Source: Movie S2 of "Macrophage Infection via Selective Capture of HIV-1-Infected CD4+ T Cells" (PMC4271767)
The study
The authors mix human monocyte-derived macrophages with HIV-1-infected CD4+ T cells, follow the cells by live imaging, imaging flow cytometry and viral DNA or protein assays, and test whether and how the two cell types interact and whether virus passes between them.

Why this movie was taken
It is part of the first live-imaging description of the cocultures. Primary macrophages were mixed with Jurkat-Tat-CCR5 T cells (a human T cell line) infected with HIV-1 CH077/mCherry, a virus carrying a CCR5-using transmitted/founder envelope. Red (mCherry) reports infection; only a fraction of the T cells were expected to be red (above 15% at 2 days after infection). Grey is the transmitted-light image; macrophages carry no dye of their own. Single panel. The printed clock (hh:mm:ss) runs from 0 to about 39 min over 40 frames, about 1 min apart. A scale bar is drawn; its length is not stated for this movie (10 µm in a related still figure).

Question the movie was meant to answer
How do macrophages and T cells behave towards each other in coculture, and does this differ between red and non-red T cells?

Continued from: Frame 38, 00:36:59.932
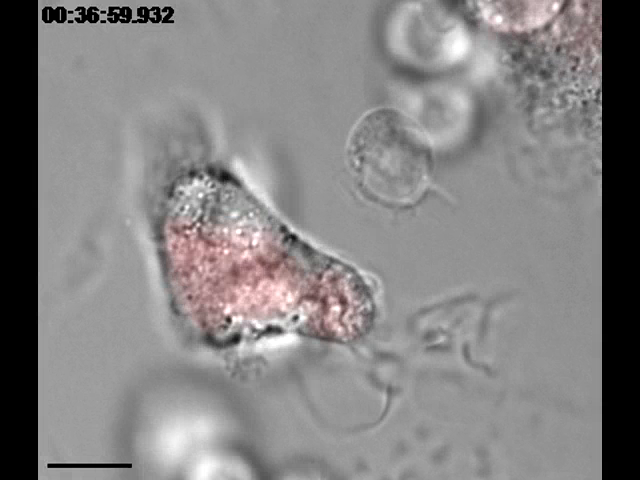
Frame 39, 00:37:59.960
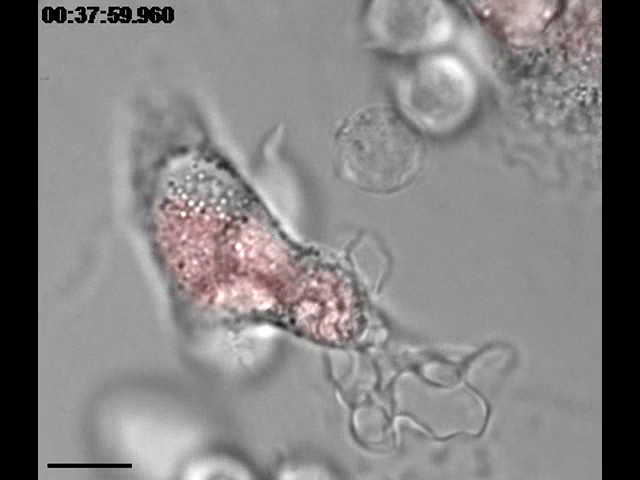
The large macrophage keeps its captured mCherry-positive cell and throws out new membrane just beyond it. The sparse loops at 37 min become a branched network of thin, clear-walled folds joined to the pole that holds the target, with a smaller loop on its upper side. Actin-driven ruffles folding back on themselves fit best and could trap fluid by macropinocytosis; blebs, or membrane shed by the target, are less likely but not excluded. No cell lies within the loops, so this is probing rather than a second capture.

The macrophage's body narrows and elongates toward this pole as its lower flank pulls in. The target's mCherry stays coarse and folded, without visible digestion or spread, and a dark seam returns between the two older mCherry zones, again arguing against mixed contents.

A blurred round body now shows beside the retracted lower flank. It is probably the unlabelled T cell lost at 36 min, out of focus rather than engulfed. The upper T cell loses its spike and stays free.

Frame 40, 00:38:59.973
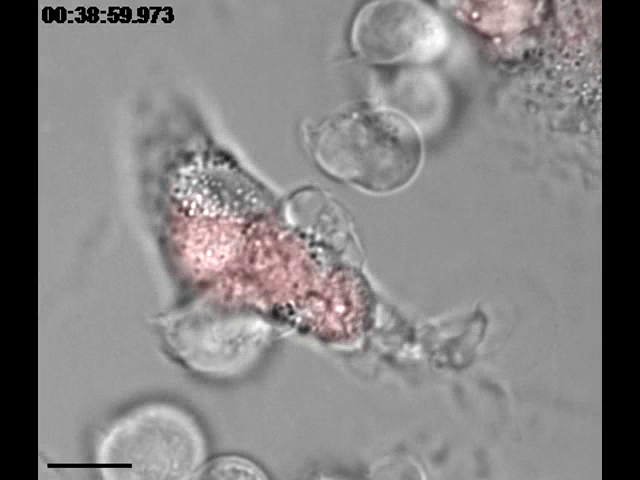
The large macrophage keeps its captured mCherry-positive cell and draws in the membrane it threw out beyond it. The branched loops collapse within a minute into a granular, tapering stalk with a small folded tip, which fits transient actin ruffles better than shed target membrane. The target's mCherry stays coarse and bounded against the older zones, with dark granules gathered where it joins the body. These could be lysosomes or other vesicles, but digestion, mixing and a sealed phagosome remain unproven.

An unlabelled T cell below sharpens into an intact, pointed oval pressed to the macrophage. It is most simply the one lost from view at 36 min, returned to focus, but it was not traced without a break, and other T cells are drifting in from below. A clear-walled lobe now lies along the opposite flank, either a ruffle or bleb or the blurred, spiked body seen there a minute ago. The upper T cell elongates and raises a small ruffle, still free.

Over the movie, the clearest uptake is of an infected but stressed-looking cell, so infection alone cannot be credited for the selectivity.

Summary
Macrophages probe neighbours with short-lived, probably actin-driven ruffles and processes, and occasionally turn a contact into whole-cell engulfment. The large macrophage already carried an mCherry-range signal at 0 min, as did a probable macrophage at the edge of the field; the second, lower macrophage showed none, which argues against general autofluorescence. The first mCherry-positive cell, which had a ruffled rim from the start, moved to the large macrophage's flank by about 9–11 min. The two shared one outline at 12–13 min and formed a compact, often seamed block from 17–19 min onward. That cell could be an engulfed infected T cell or a tightly apposed macrophage.

The compact, granular mCherry-positive cell stayed free for almost 30 min. Loops unfolded from the macrophage toward it at 27 min, a thin process reached it at 29–30 min, and an arm and rim surrounded it (31–33 min). The macrophage's body then advanced onto the nearly stationary target until their mCherry zones touched at 35 min, and one smooth margin enclosed both by 36–37 min. By 39 min three adjoining mCherry zones lay in one elongated body. Unlabelled T cells touched macrophages repeatedly, deformed and recovered; none was visibly engulfed.

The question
The movie answers this partly. Macrophages contact both kinds of T cell, but lasting association and apparent uptake involved only mCherry-positive cells. The 29–37 min frames show this best for the compact cell; the 11–19 min frames suggest it for the earlier one, less securely. Unlabelled T cells beside the same macrophage remained outside; one lost from view at 36 min was probably the intact cell seen there at 39 min. The difference fits selective uptake of infected cells, but rests on one or two events in one macrophage. Sealed phagosomes, virus transfer and macrophage infection are not shown, and the captured cell's stressed look is confounded with infection. Other work leaves both causes open: apoptotic infected Jurkat cells reached macrophages mainly by phagocytosis and living ones mainly by fusion (PMC10067447), while Vpu, by lowering the "don't-eat-me" protein CD47, raised phagocytosis of infected T cells without a matching rise in apoptosis (PMC8406190).

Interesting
1. The compact cell passed close to the macrophage at 16 min, out of focus and perhaps without touching, and was taken about 15 min later, after a lobed phase. Chance of contact may explain the delay, or recognition may need a threshold, such as phosphatidylserine exposure, loss of CD47 or a particular macrophage polarity. Confidence is low (one cell). Test with live annexin V and a viability dye, Env-blocking antibodies, and uninfected apoptotic T cells.

2. One macrophage may have taken up targets serially, its mCherry zones staying distinguishable through seams that recurred more than 20 min after the first cell joined. This suggests separate, slowly processed compartments rather than fusion, which in other work gives a homogeneous reporter signal through the joined cell (PMC10067447). In a companion movie with a GFP-reporting virus, two bright bodies likewise stay discrete inside a macrophage from about 59 to 81 min. Confidence is moderate for the second capture and low for the first. Test with macrophage membrane dye, confocal stacks, and pH and lysosome reporters over hours; a cytosolic dye would reveal fusion.

3. Capture was followed by a burst of looped ruffles beyond the target at 37–38 min, collapsing by 39 min. They may be leftover cup membrane, continued searching or macropinocytosis. Confidence is moderate that they are ruffles, low about function. Test with an F-actin reporter, fluorescent dextran, and inhibitors of actin or macropinocytosis.

